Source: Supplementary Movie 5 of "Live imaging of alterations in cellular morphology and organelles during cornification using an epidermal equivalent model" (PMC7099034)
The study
The authors grow a layered epidermis in culture from normal human keratinocytes and use three-dimensional two-photon time-lapse imaging to follow cells of the stratum granulosum (granular cells) during cornification, the terminal differentiation that turns the uppermost granular cells into corneocytes of the outermost layer.

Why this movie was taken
It adds a label for acidic organelles to the labels for cell shape and nucleus. The model is living, with no knockdown. Blue is Hoechst 33258 (nuclear DNA), green is CellTracker Green (used to show cell shape) and red is LysoTracker Red (acidic vesicles, including lysosomes). The large upper panel appears to be an optical section in the plane of the tissue, and the narrow lower panel a vertical section with the skin surface towards the top. Frames are 2 min apart; the printed clock runs from 0 to 320 min. A scale bar is drawn; its length is not printed in the movie (10 µm in the matching figure).

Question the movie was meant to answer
Do the acidic vesicles, the cell's shape and the nucleus change over time in a granular cell, and if so how and when relative to one another?

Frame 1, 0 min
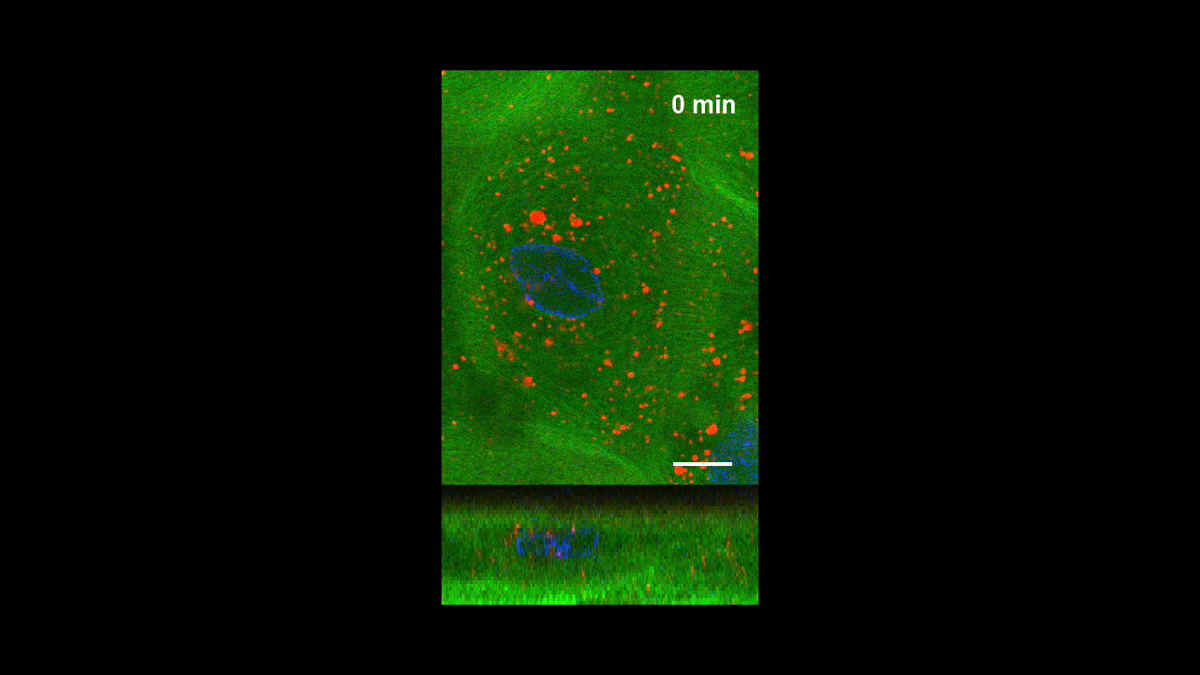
The granular cell here is still alive and compartmentalised, close to the end of its life as a nucleated keratinocyte. In epidermis, granular cells carry keratohyalin and lipid-filled lamellar granules. They then cornify: they crosslink a protein envelope, degrade their nucleus and organelles, and flatten into dead corneocytes that form the barrier. How the cell times this self-destruction is what the movie probes, by following acidic vesicles, cell shape and DNA together.

LysoTracker is a weak base that collects where proton pumps keep a lumen acidic. Its confinement to many separate puncta therefore shows that these vesicles still hold their acid behind intact membranes, and that the cytosol is not broadly acidified. Most are small and spread through the cytoplasm. A few much larger ones lie beside the nucleus and are probably fused or clustered lysosomes or autolysosomes, although the dye cannot tell these apart or exclude other acidic granules.

The nucleus is a well-bounded oval, with Hoechst-stained DNA along its rim and in an internal strand that may be a fold or condensed chromatin. In vertical section it still has depth, and CellTracker fills a cell layer that has not collapsed. Nothing yet indicates that cornification has begun; part of another nucleus lies nearby, probably in a neighbouring cell.

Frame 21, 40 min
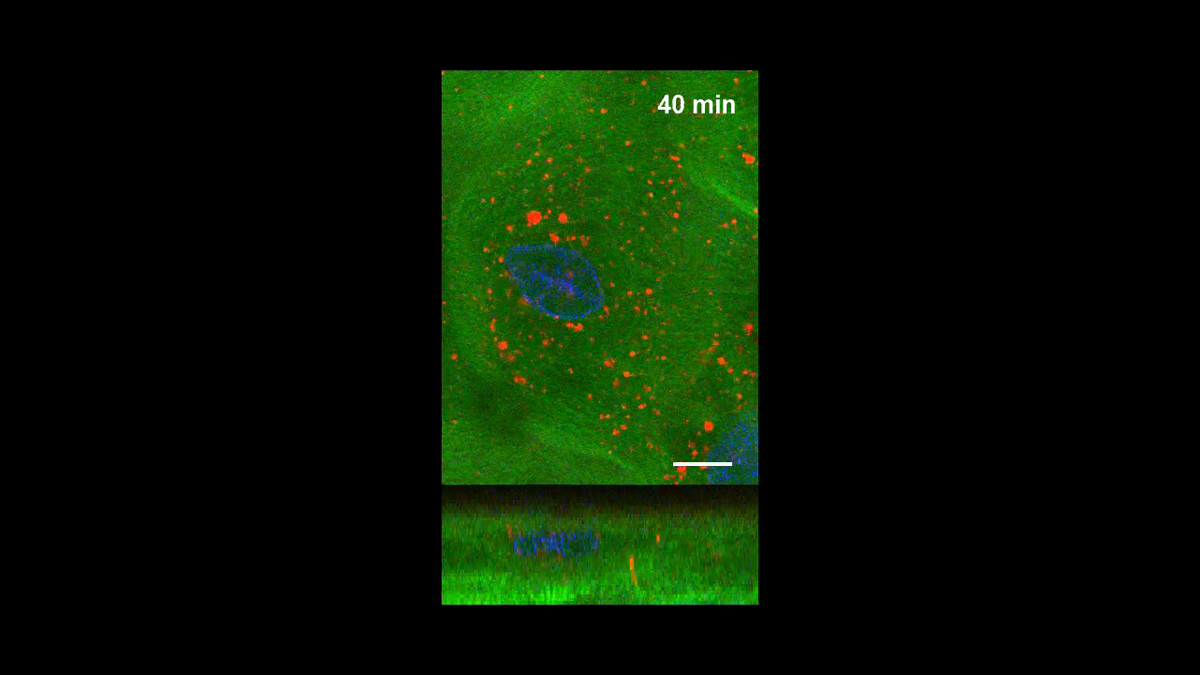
The granular cell is still maintaining its acidic compartment and has not visibly entered cornification. LysoTracker remains in discrete puncta with no diffuse cytoplasmic rise, so proton pumping and vesicle membranes are evidently still working. Many small vesicles shift position, consistent with a cytoplasm that still allows movement, probably partly motor-driven along microtubules, although sampling minutes apart cannot separate transport from diffusion. The largest perinuclear body barely moves, as expected if it is bulky or tethered. Somewhat fewer small puncta are visible by 40 min, but vesicles leaving the optical plane or dye fading could explain that as well as real loss.

The nucleus keeps its oval outline and Hoechst-stained rim. Its internal strand varies, and puncta intermittently appear along it, which favours a groove in the nuclear envelope over condensed chromatin. The nucleus looks slightly shallower in vertical section, but too marginally to call flattening. CellTracker shows no clear change in cell shape.

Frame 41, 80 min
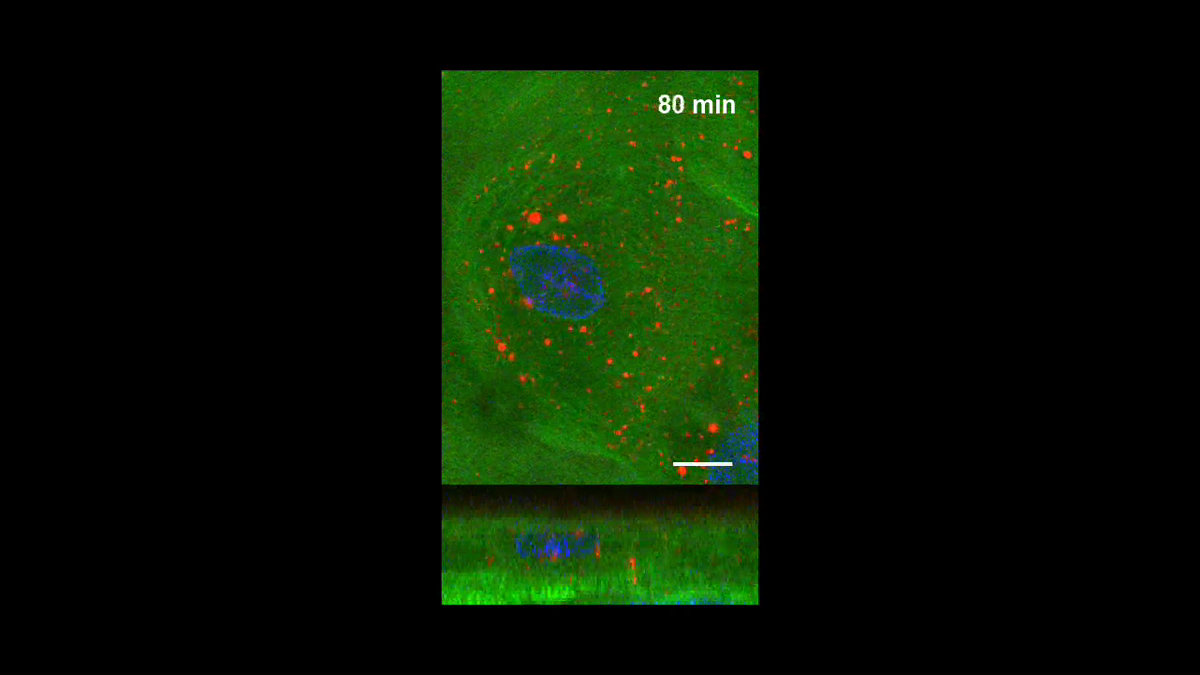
The granular cell still keeps its acid inside vesicles and its DNA inside an intact nucleus, so visible cornification has not begun after 80 min. The large perinuclear acidic bodies barely move and stay bright, so proton pumping continues there. Small LysoTracker puncta are fewer and fainter by 80 min, but not through a steady loss: in one 2-min step, at 50–52 min, they become about a third more numerous while the whole vertical section shifts at once. The imaged plane therefore moved, and slow drift around that step can explain the thinning at least as well as real deacidification; dye fading remains possible. No clear diffuse rise in the cytosol points to mass vesicle rupture.

At the same step several puncta appear over the nuclear interior, then fade between about 66 and 80 min. The vertical section places puncta mainly at the nuclear surfaces, so they are probably cytoplasmic vesicles in the envelope groove, brought into view by the shift, rather than inside the nucleus. The nucleus keeps its outline and depth, giving no support to the slight shallowing noted earlier, and CellTracker shows no collapse of the cell.

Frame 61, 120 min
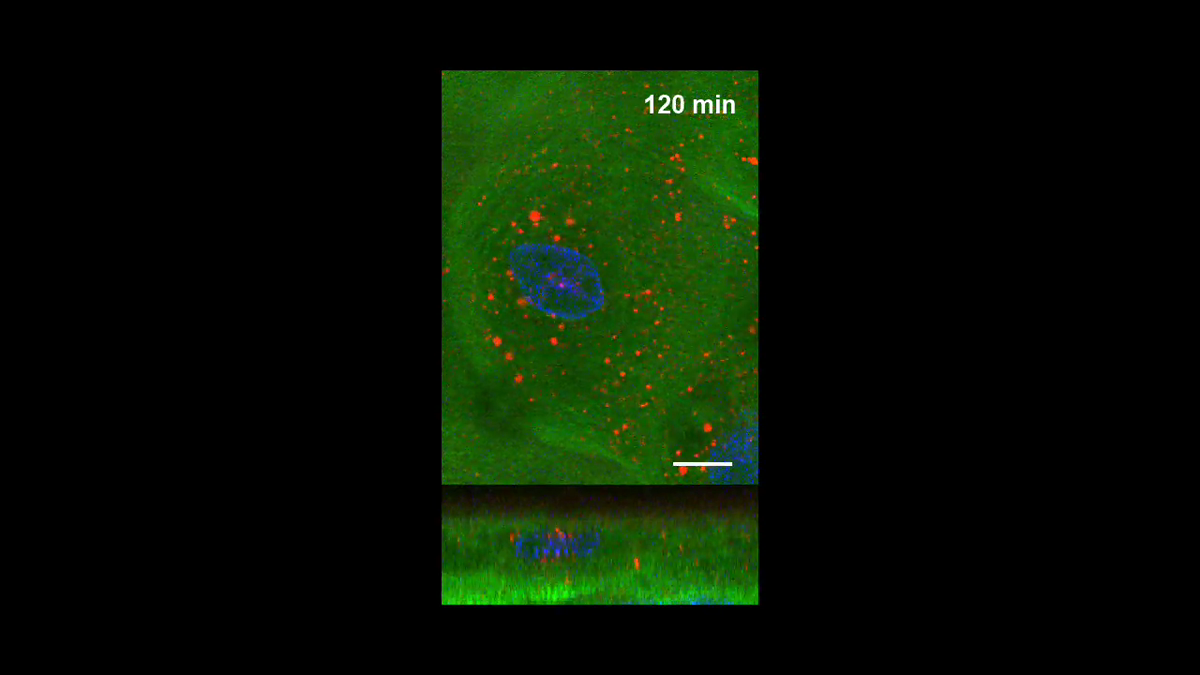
The granular cell holds steady for another 40 min, with acid still locked in vesicles, DNA inside a well-bounded nucleus and no sign of collapse. Small LysoTracker puncta keep rearranging, but through to 120 min they show no progressive decline. This weakens dye fading or gradual deacidification as explanations for the thinning seen by 80 min and favours vesicles moving through the section.

The largest perinuclear body stays bright and nearly still. Its smaller neighbour blurs and dims by about 114 min, then partly sharpens again by 120 min, so it more probably moved in depth than lost its acid. Acidic puncta come and go over the nucleus, and the vertical section still places many at its upper and lower faces, consistent with vesicles lying in surface grooves.

The nucleus and the CellTracker-filled layer keep their depth. Any preparation for cornification, such as protease or crosslinking-enzyme activation, would be invisible to these dyes; so far the movie shows a long, stable period with no visible commitment.

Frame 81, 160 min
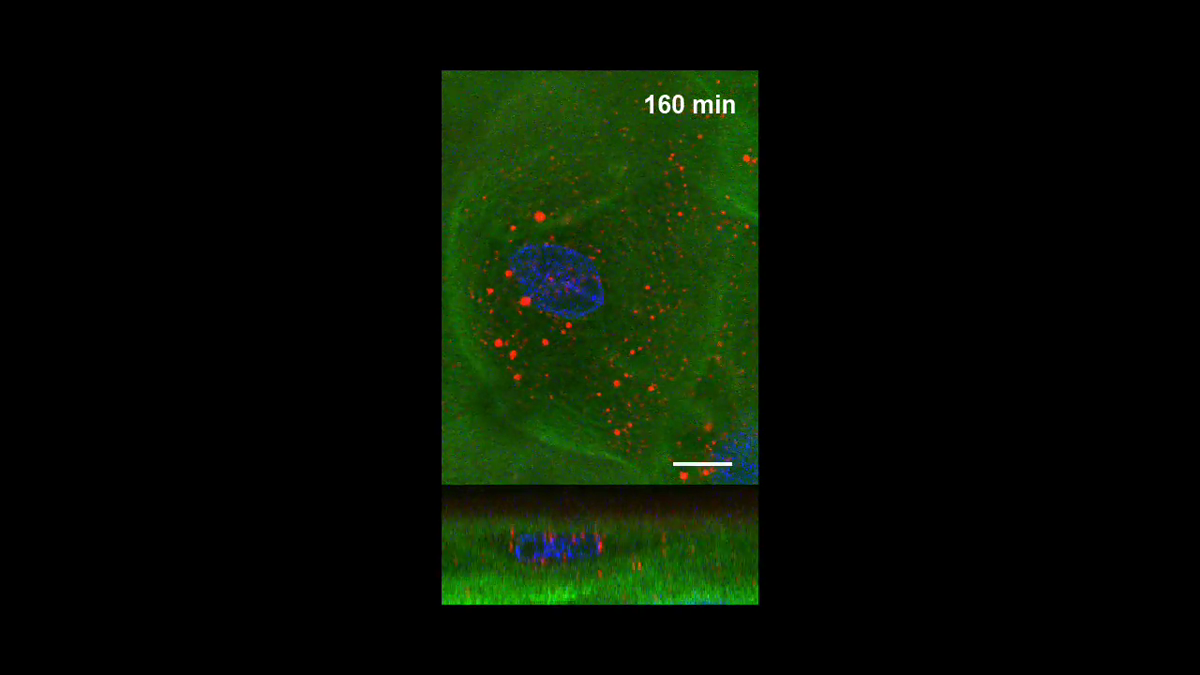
The granular cell begins to leave its long steady state at the end of this interval. CellTracker holds until about 152 min, then drops by roughly 15–25% by 160 min in this cell alone, while neighbouring cells lose only a few per cent. That confinement argues against a focal shift or bleaching. Brighter curved bands stand out toward what is probably the cell's edge. The dye could be leaking or thinning out as the cell changes shape. If this is the fluorescein-based CellTracker, cytosolic acidification would also dim it, and in mouse skin granular cells acidify as they die (PMC10744242); the movie does not choose between these.

Acidic vesicles have not ruptured en masse: LysoTracker stays punctate, without a diffuse rise. At 124–126 min one body against the nuclear edge brightens sharply, another above the nucleus fades, and more puncta appear over the nucleus, all as the whole vertical section shifts in the same step. These swaps therefore reflect a change of imaged plane, not gain or loss of acid.

The nucleus keeps its outline and depth. Its DNA looks sharper at 160 min, probably helped by the dimmer surrounding cytoplasm, so this is not yet evidence of condensation.

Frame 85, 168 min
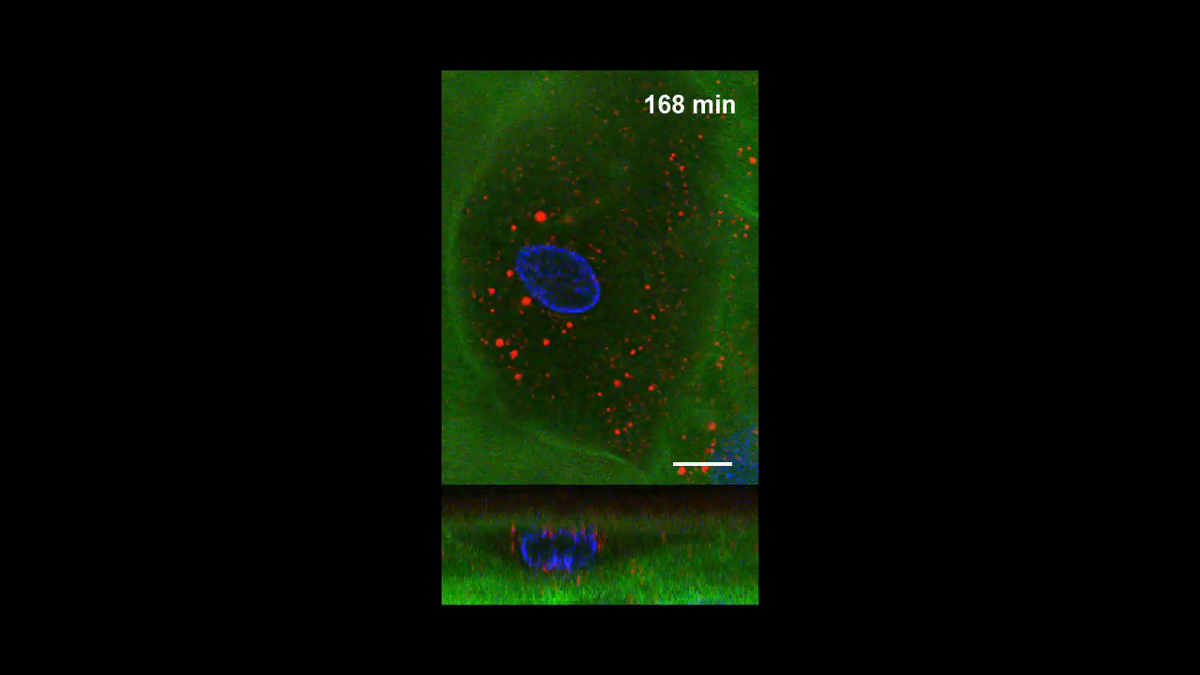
The granular cell has now plainly left its steady state and is probably entering cornification. CellTracker dims steeply by 168 min throughout this one cell while its neighbours stay bright. Leakage through a permeabilised plasma membrane or quenching by an acidified cytosol could both do this, and the dye cannot separate them.

The nucleus rounds up as this happens. Its area in plane shrinks from about 150 to 130 µm², yet its depth grows by more than half, mostly downward, so it probably gains volume. Its internal strand fades while its rim sharpens, and the puncta over it disappear, supporting the envelope-groove interpretation: the folds probably smooth out as cytoskeletal compression relaxes or water enters. In isolated granular cells, bulk water content rises early in this form of death (PMC9102150). The DNA shows no loss yet.

Most acidic vesicles outlast this change. LysoTracker stays punctate with no diffuse rise, so mass lysosomal rupture does not precede the cytoplasmic change. Roughly a quarter of the puncta, mainly small, faint ones, do drop from view between 160 and 168 min while those in the neighbouring cell do not. Most bright puncta hold their positions, while some in the neighbour shift, perhaps because this cell's cytoplasm is becoming less mobile.

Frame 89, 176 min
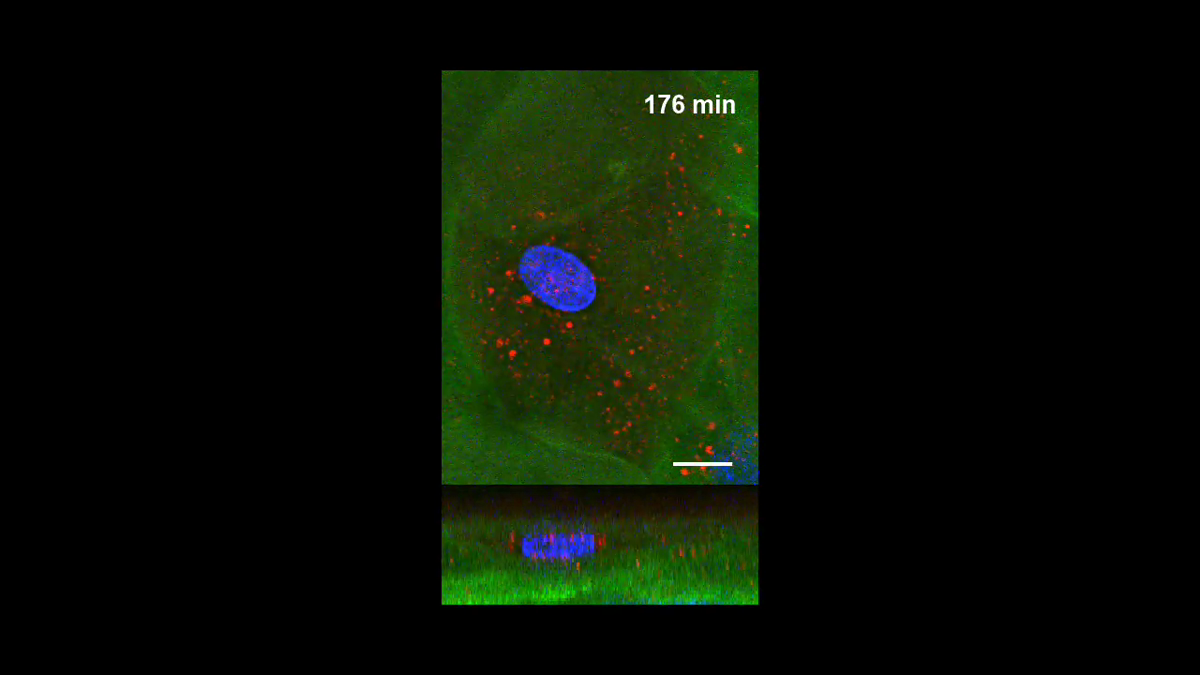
The granular cell is now collapsing, the most rapid shape change so far. In vertical section its CellTracker-poor lens is fullest at 168–170 min and nearly vanishes by 176, and the nucleus loses roughly 40% of its depth while also shrinking in plane, from about 130 to 110 µm². The nucleus therefore loses about half its volume, probably by losing water, reversing its earlier rounding. Its mean Hoechst signal about doubles. Interior filling begins at 172–174 min, while the nucleus is still deeper than in its long steady phase, when its interior looked dark, so merging of its surfaces in one optical section is not enough: DNA is probably being concentrated and spread inward, or more dye enters. The apparent CellTracker recovery is probably adjoining cells entering the section rather than dye returning, since a cell border also appears across the area.

Diffuse LysoTracker signal rises from 172 min and has nearly doubled by 176, in this cell and its nucleus but barely in its neighbours. Dye leaking from vesicles or an acidified cytosol would both fit; haze from the cornified layer above may add to it. Several large acidic bodies dim between 170 and 174 min, the largest above the nucleus first, while others stay bright. Partial acid loss or rupture could explain this, but flattening may also carry them out of the plane.

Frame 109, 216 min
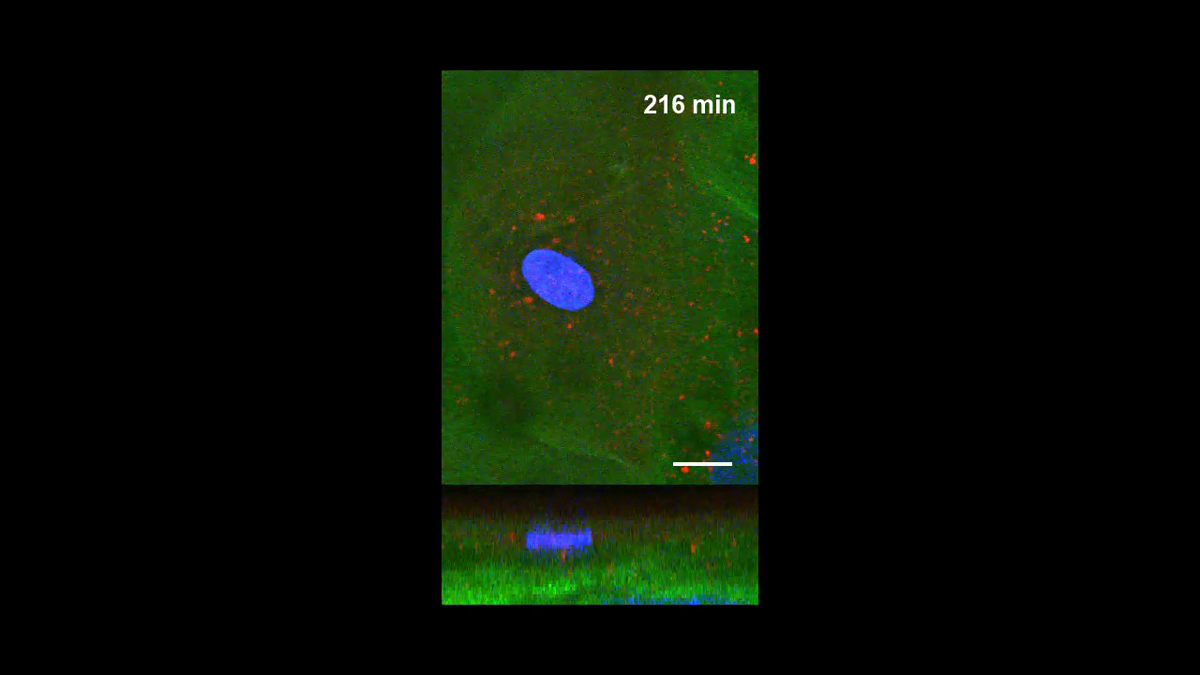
The granular cell now loses most of its distinct acidic vesicles, after its collapse and while its DNA remains. LysoTracker puncta fade in place over tens of minutes rather than bursting together, and roughly half of those visible at 176 min are gone by 216. The loss looks sharpest at 184–186 min, but the whole vertical section shifts in that step, neighbouring puncta brighten, and the large dimmed body above the nucleus brightens again, so part of that drop is a change of plane and that body had not lost all its acid. Neighbouring cells keep bright puncta afterwards, which argues against bleaching.

The diffuse LysoTracker rise levels off by about 182 min at roughly twice its value before collapse, while neighbours stay flat. It therefore precedes most of the vesicle loss. Vesicles may have become leaky before they emptied, or an acidified cytosol may hold the dye; neither proves rupture.

The nucleus finishes thinning by about 180 min, perhaps to the limit of depth resolution, and its later rise toward the surface belongs to the section shift. Its outline keeps shrinking, from about 110 to 97 µm². Its puncta and Hoechst rim give way to an even, bright fill, favouring concentrated chromatin, although the display is now close to saturation and exaggerates the evenness. A faint Hoechst haze above the nucleus could be escaping DNA or scatter, but the sharp outline shows no wholesale breakdown.

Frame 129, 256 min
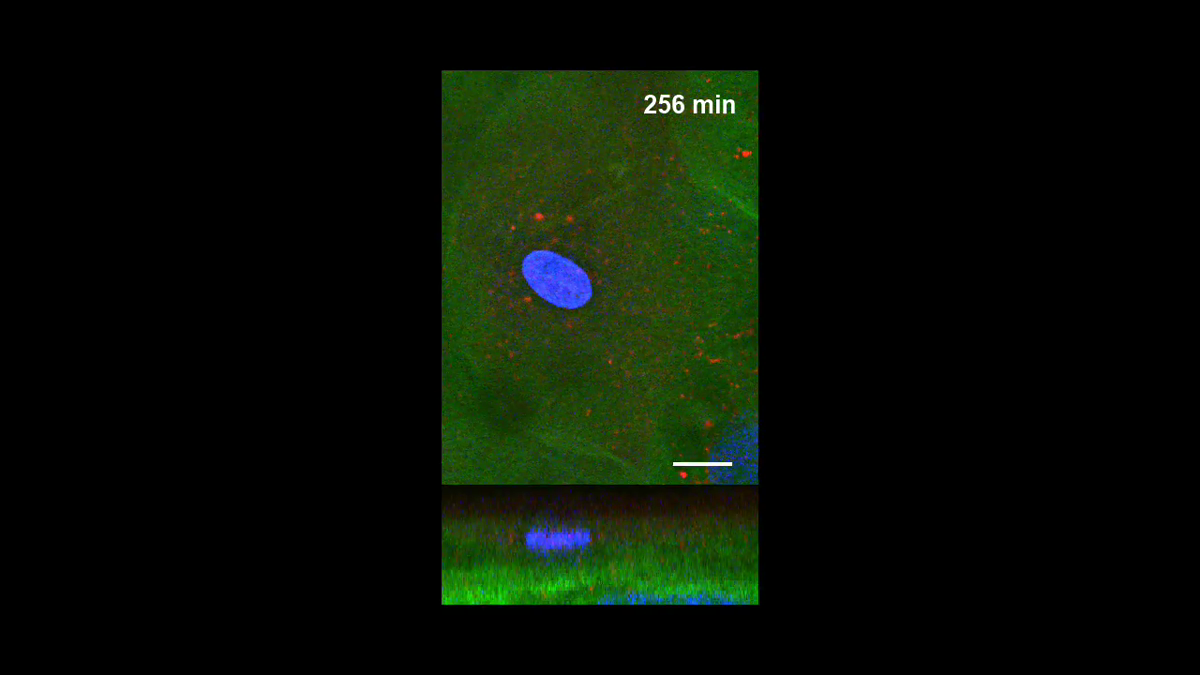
The granular cell has settled into a slow phase after its collapse, with most of its acidic compartment gone but its DNA still retained. The nucleus stays thin and sharply bounded and keeps shrinking slowly in plane, from about 97 to 90 µm², and its nearly even Hoechst fill shows only faint mottling. In other work, mice lacking both DNase1L2 and epidermal DNase2 retain nuclear DNA in the cornified layer (PMC5527052), so these nucleases normally remove it. Any such digestion here has not yet caused visible DNA loss, although Hoechst could miss cuts in DNA that remains in place and the near-saturated display could hide a moderate fall. The haze above the nucleus does not clearly grow, which favours scatter over progressive escape.

The few surviving LysoTracker puncta around the nucleus fade only slightly and keep almost the same positions for 40 min, while puncta in adjoining cells rearrange. This strengthens the earlier suggestion of an immobilised cytoplasm, probably from water loss, keratin compaction or protein crosslinking. The survivors may still hold acid, or simply retain trapped dye. The diffuse LysoTracker signal stays raised, so whatever holds that dye in the cell persists. CellTracker shows no further collapse.

